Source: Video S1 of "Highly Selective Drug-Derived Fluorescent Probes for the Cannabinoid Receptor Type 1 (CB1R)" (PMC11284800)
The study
The authors build fluorescent probes from known drug-like CB1R ligands by adding a linker and a dye, then test them in binding assays, computer models and live cells.

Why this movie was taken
It is part of the live-cell imaging test of probe 29, which carries the orange-emitting dye TAMRA. The cells are human HEK293TR cells with tetracycline-inducible, SNAP-tagged human CB1R; the text cites the video for cells with the receptor induced (1 µg/ml tetracycline, 48 h), but no label in the frames confirms this. Blue: nuclei (Hoechst 33342). Orange-red: most likely TAMRA fluorescence of probe 29 (250 nM; shown yellow in the paper's figure). Single panel, confocal, 63× water objective, 22 °C. The methods describe 10 min kinetic recordings with a break to add the probe; which frame follows the addition is not stated. 22 frames, no printed clock or scale bar; the microscope's field is stated as 0.21 × 0.21 mm.

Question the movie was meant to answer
Does probe signal appear on or in these living cells, and if so when, where and in which cells?

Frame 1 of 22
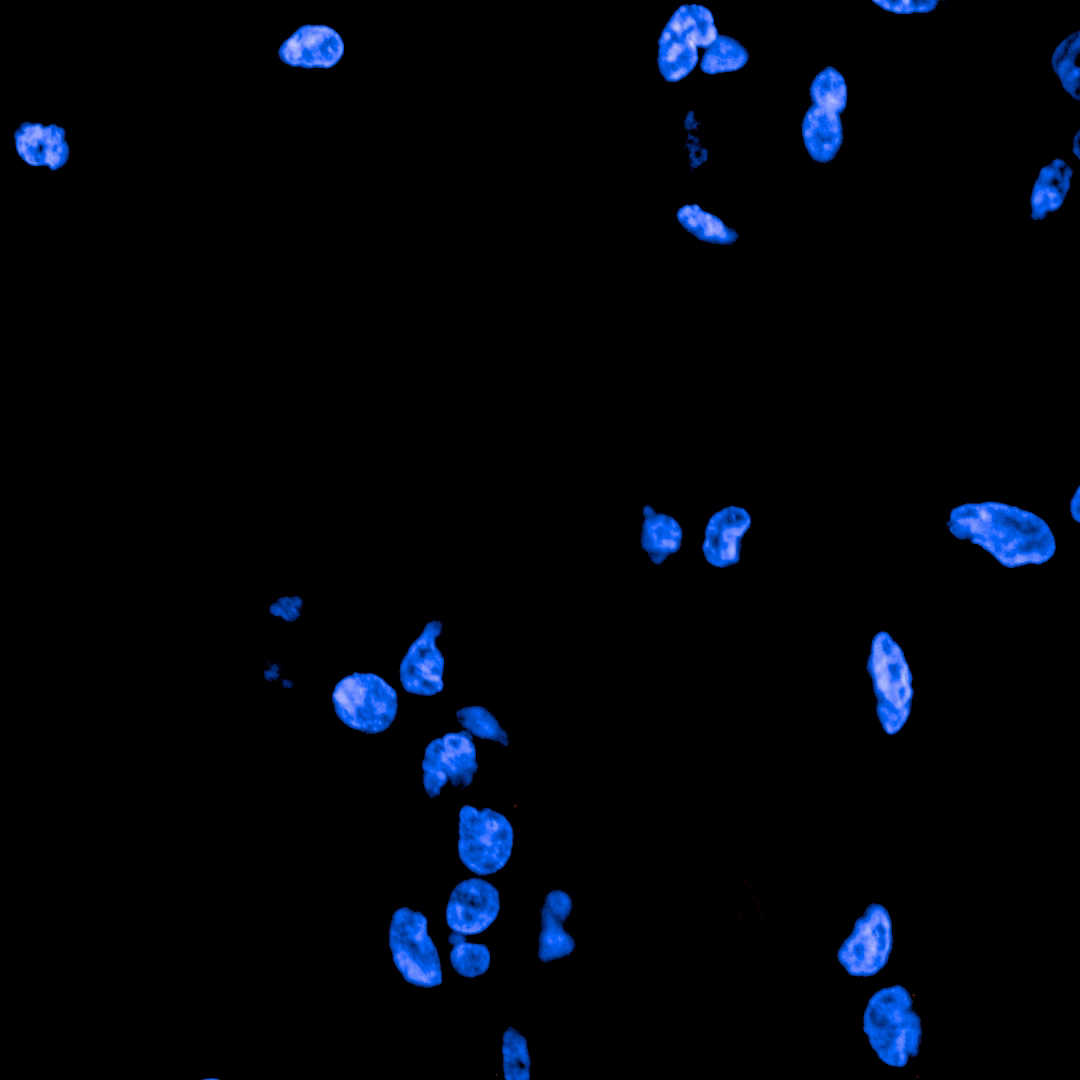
These are living HEK293TR cells engineered to make human CB1R when given tetracycline, and probably induced here. CB1R is a Gi/o-coupled receptor that spans the plasma membrane seven times and normally responds to lipid-like endocannabinoids. Its binding pocket lies within the helix bundle, and other work suggests that lipophilic ligands can reach it through the surrounding bilayer. Probe 29 carries TAMRA on such a ligand, so binding to surface receptors should outline cells. Signal inside could instead mean internalised receptor, the intracellular CB1R pool known in many cells, or dye partitioning into membranes.

At this point the cells carry almost no TAMRA signal. Hoechst, bound to DNA, shows about 30 nuclei, many 10–20 µm long, with textured chromatin and darker areas that are probably nucleoli. Several are lobed or pinched, but none shows clearly condensed mitotic chromosomes; the faint fragments are probably nuclei grazed by the optical section. Cell bodies and membranes are unlabelled, so the wide gaps between nuclei may still contain cytoplasm.

The few barely detectable TAMRA-channel specks, and a faint arc in a nucleus-free area among the lower cells, could be autofluorescence or the first trace of probe. The state fits a pre-addition baseline, but one frame cannot prove it.

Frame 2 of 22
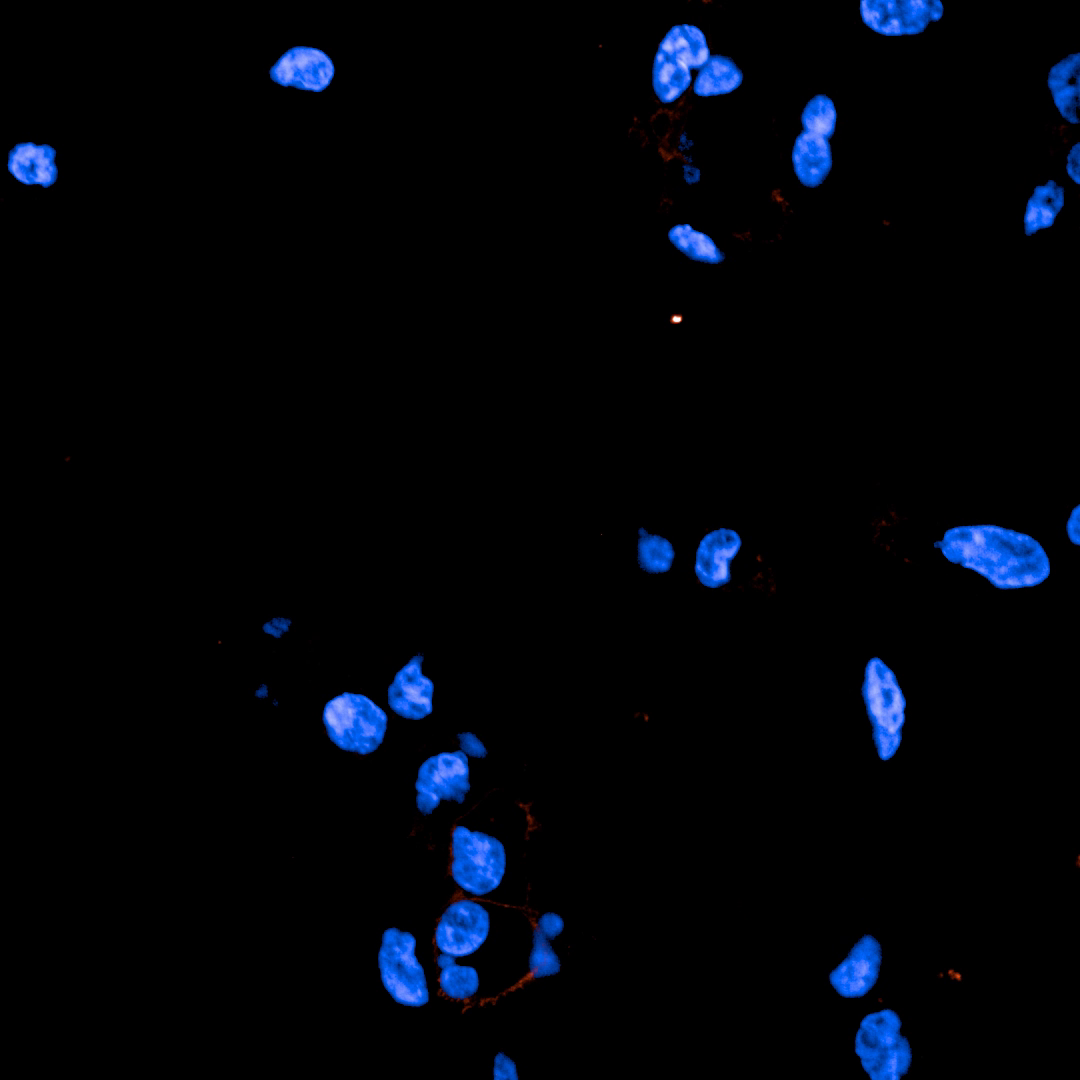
Probe 29 has now begun to label a few cells, mainly at their surfaces. In the lower cluster, TAMRA traces thin, patchy borders around two neighbouring cells, including the contact between them. Their cytoplasm and nuclei stay dark, so the gaps beside these nuclei do hold cell body, as suspected. A border-first pattern fits probe reaching CB1R in the plasma membrane, though lipophilic dye entering the bilayer could look similar without a competitor control.

Fainter lacy patches appear near the upper nuclei and beside some cells at right; these may be membrane cut obliquely or intracellular label. Most cells remain unlabelled, perhaps because receptor levels differ or binding has barely begun. The isolated, very bright speck away from nuclei is probably aggregated probe or debris.

The nuclei have shifted together and some are cut at a slightly different level, consistent with a pause for probe addition between these frames. The earlier faint arc has not clearly strengthened, so it was probably not early binding.

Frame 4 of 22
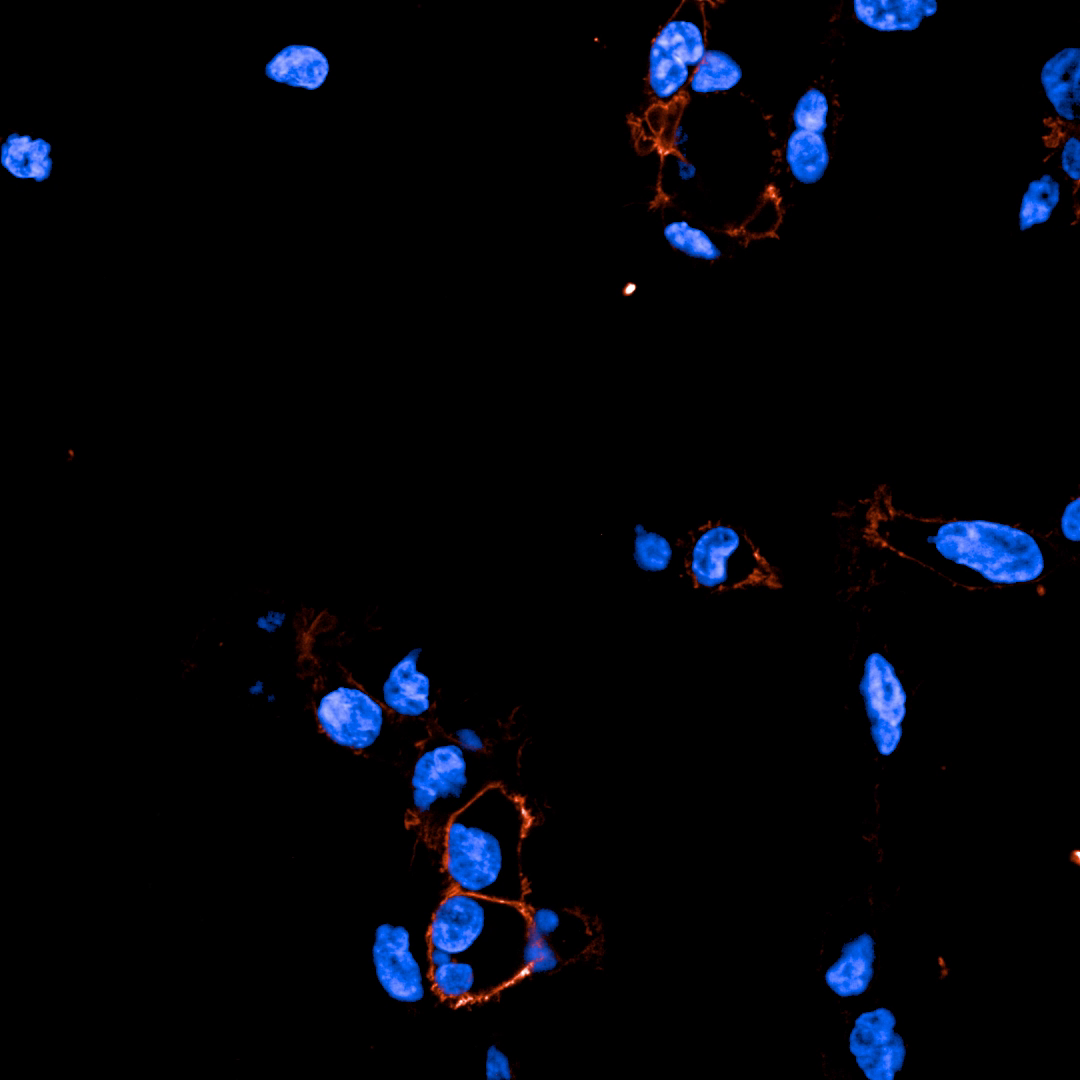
Probe 29 is accumulating steadily on the cell surface: the borders it marked first brighten in both successive frames, and more cells become outlined. The neighbouring pair in the lower cluster now has nearly continuous TAMRA outlines and a strong shared contact, where two membranes lie together. The cells with the large elongated nucleus and the kidney-shaped nucleus at right also gain outlines. This gradual rise fits progressive occupancy of CB1R, limited by delivery and binding.

The fringed edges are probably filopodia, retraction fibres or membrane folds. The lacy patches among the upper nuclei now join cell borders, so they look more like folded surface membrane than intracellular label. Cell interiors remain mostly dark, giving no clear sign of internalisation yet.

The two isolated upper-left cells and the one beside the bright pair remain essentially unlabelled in the same bath. Unequal receptor expression probably explains this; uniform bilayer partitioning fits less well, though neither is tested here. The bright speck is gone in frame 3 and a similar one lies about 10 µm away in frame 4 while the cells stay put, supporting loose aggregate or debris.

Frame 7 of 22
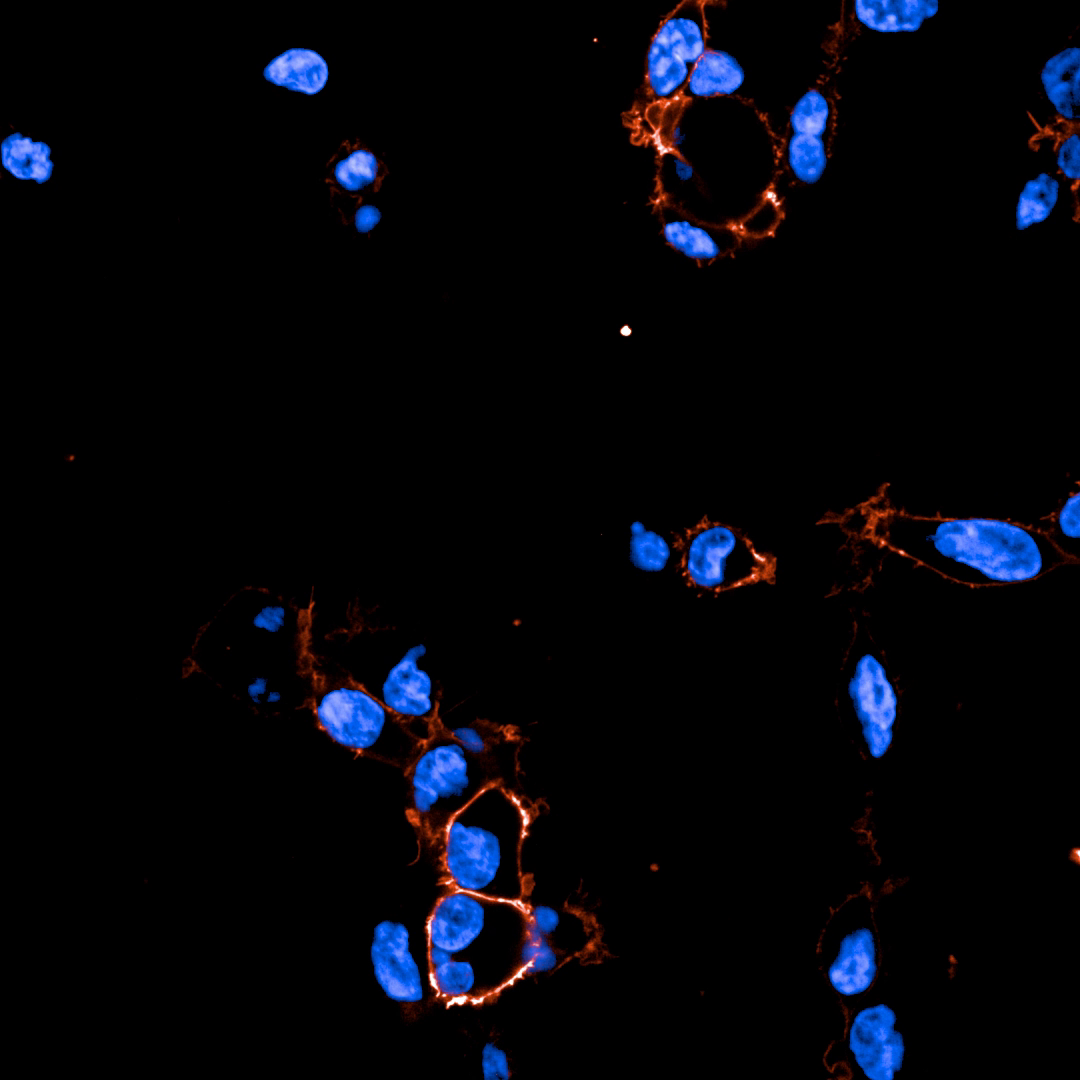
Probe 29 keeps loading onto the plasma membrane, and weaker cells now become visible. TAMRA rises frame by frame on borders already marked, while faint outlines emerge around cells in the lower right. The dark space they enclose confirms that these cells extend well beyond their nuclei. Continued gain without a plateau suggests binding has not reached equilibrium, although the brightest borders approach display saturation.

A thin outline now encloses both chromatin fragments beside the lower cluster. They probably belong to one cell, perhaps with a lobed or fragmented nucleus; a division is possible, but no chromosome movement shows it.

The small fringed cell at upper left appears abruptly, nucleus and surface label together, so it probably drifted or settled into the optical section.

Interiors still lack clear puncta, giving no evidence of internalisation. The two isolated upper-left cells remain dark, and the cell beside the bright pair nearly so, strengthening the case for cell-to-cell differences in accessible receptor, though receptor itself is not measured here.

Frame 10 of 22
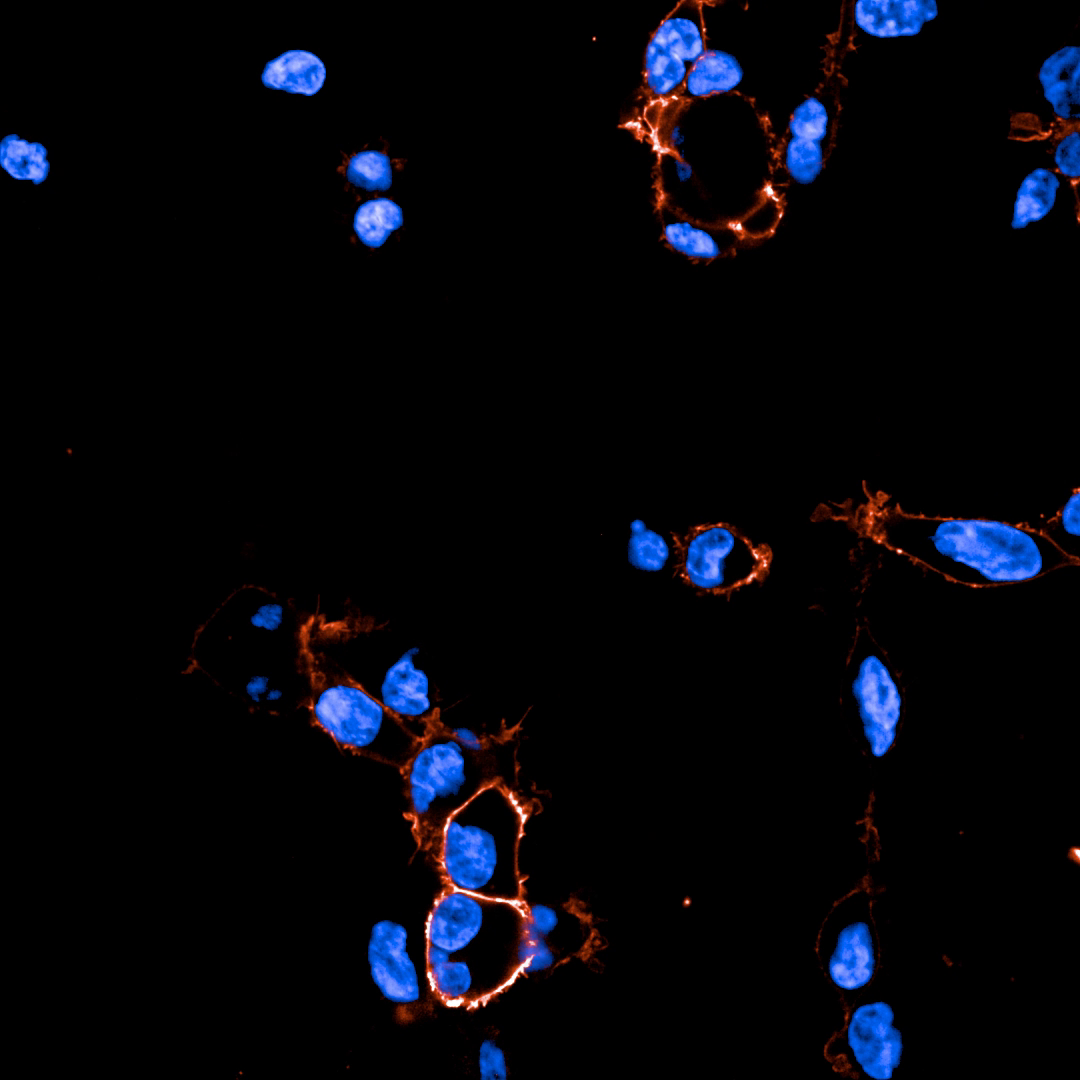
Probe 29 loading now slows overall, but unevenly. The brightest borders are near display saturation, so they cannot show it. The unsaturated outlines in the lower right change little, and the kidney-shaped-nucleus cell gains only modestly, whereas the outline of the large elongated nucleus and the upper arm of the lower cluster still brighten by roughly half. Binding may be approaching equilibrium in some cells before others, though small focus shifts could mimic or mask gain.

The labelled membrane itself is moving. The kidney-shaped-nucleus cell draws its fan-like tip into a rounder end, fringes on the lower cluster spread and rearrange, and spiky projections at the far right give way to a looped sheet. Actin-driven ruffling and retraction probably cause this, with the probe simply riding on the membrane.

The small fringed cell's second nucleus enlarges in section as its label thins, supporting loose, shifting cells rather than lost binding. The two chromatin fragments stay about 14 µm apart, arguing against active anaphase.

Interiors remain free of clear puncta. Of the isolated upper-left cells, one stays dark and the leftmost shows only a labelled scrap beside it in frames 8 and 9, so selective surface labelling persists without visible internalisation.

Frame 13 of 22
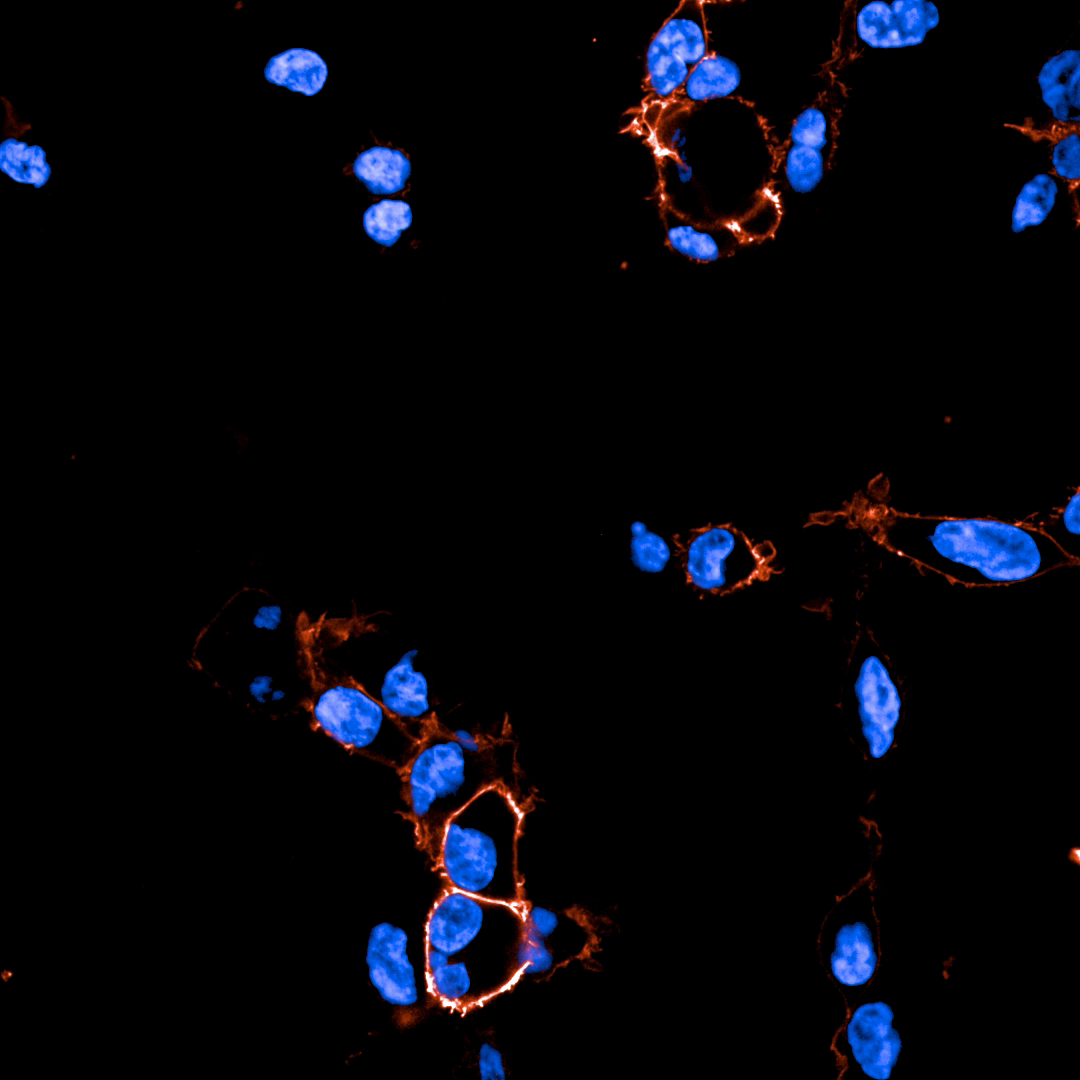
Probe 29 labelling has nearly levelled off, while the membrane carrying it keeps remodelling. Unsaturated outlines, such as those around the large elongated nucleus and the lower-right cells, change little over these frames, strengthening the case for near-equilibrium binding, although bleaching could offset slow gain.

The kidney-shaped-nucleus cell reshapes its rounded tip into a small labelled loop with fine projections. The fan beside the large elongated nucleus also forms petal-like folds, and the looped sheet at far right becomes flatter and spikier. These are probably actin-driven ruffles seen in section. A loop could precede macropinocytosis, but none is seen closing or moving inward. Interiors still lack clear puncta, though 22 °C would slow endocytosis.

The leftmost isolated cell gains a labelled fan of membrane beside its nucleus, which grows from a trace to a distinct sheet over these three frames. It therefore carries probe-accessible membrane after all; a ruffle spreading into the section would explain the late appearance better than slow binding. The other isolated cell remains dark. The small fringed pair shifts abruptly, again suggesting loose attachment.

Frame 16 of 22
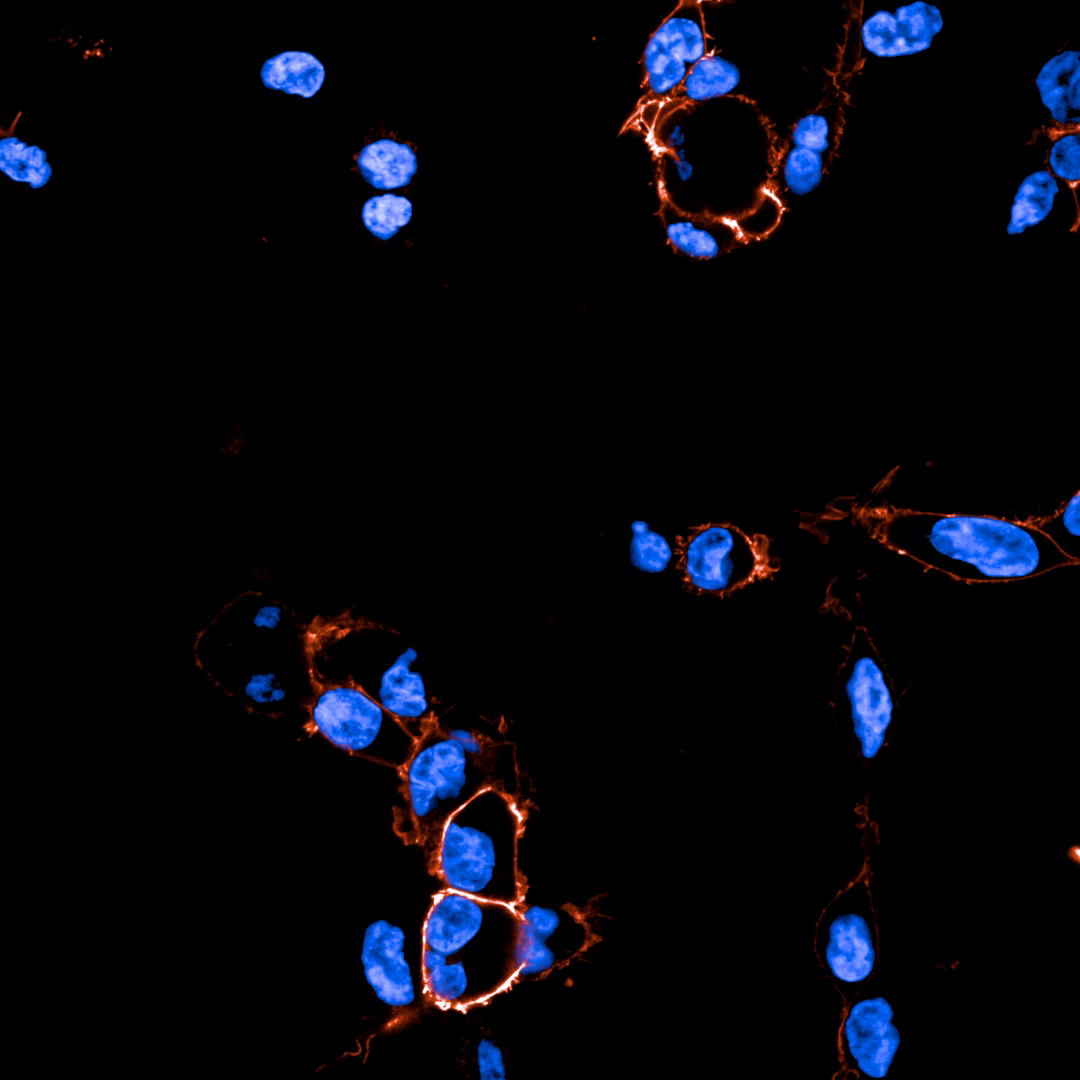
Probe 29 remains on the plasma membrane with little net gain, while the cells keep reshaping that surface. Outlines in the lower right are at most slightly clearer, consistent with near-equilibrium binding.

The kidney-shaped-nucleus cell's loop breaks up into projections and then a compact fringe, and no labelled vesicle appears inside, so this loop gives no evidence of macropinocytosis. The petal-like folds beside the large elongated nucleus give way to straighter spikes, probably as actin-supported ruffles collapse or leave filopodia or retraction fibres. At the top of the lower cluster, the fringed patch resolves into an outline around a dark cell body, supporting surface membrane seen obliquely earlier.

A cluster of bright TAMRA puncta, about 12 µm wide and without a Hoechst nucleus, appears within one frame above the leftmost cell. It is probably a cell or cell fragment settling into the section, with blebs or filopodia cut across, or aggregated probe; endosomes are possible, but no surrounding cell outline shows the puncta to be internal.

A branched, labelled process now stands out at the base of the nearly dark cell beside the bright pair. Its owner is unclear, and a focus shift may have revealed it. The leftmost cell keeps its labelled sheet, the other upper-left isolated cell stays dark, and the chromatin fragments remain the same distance apart.

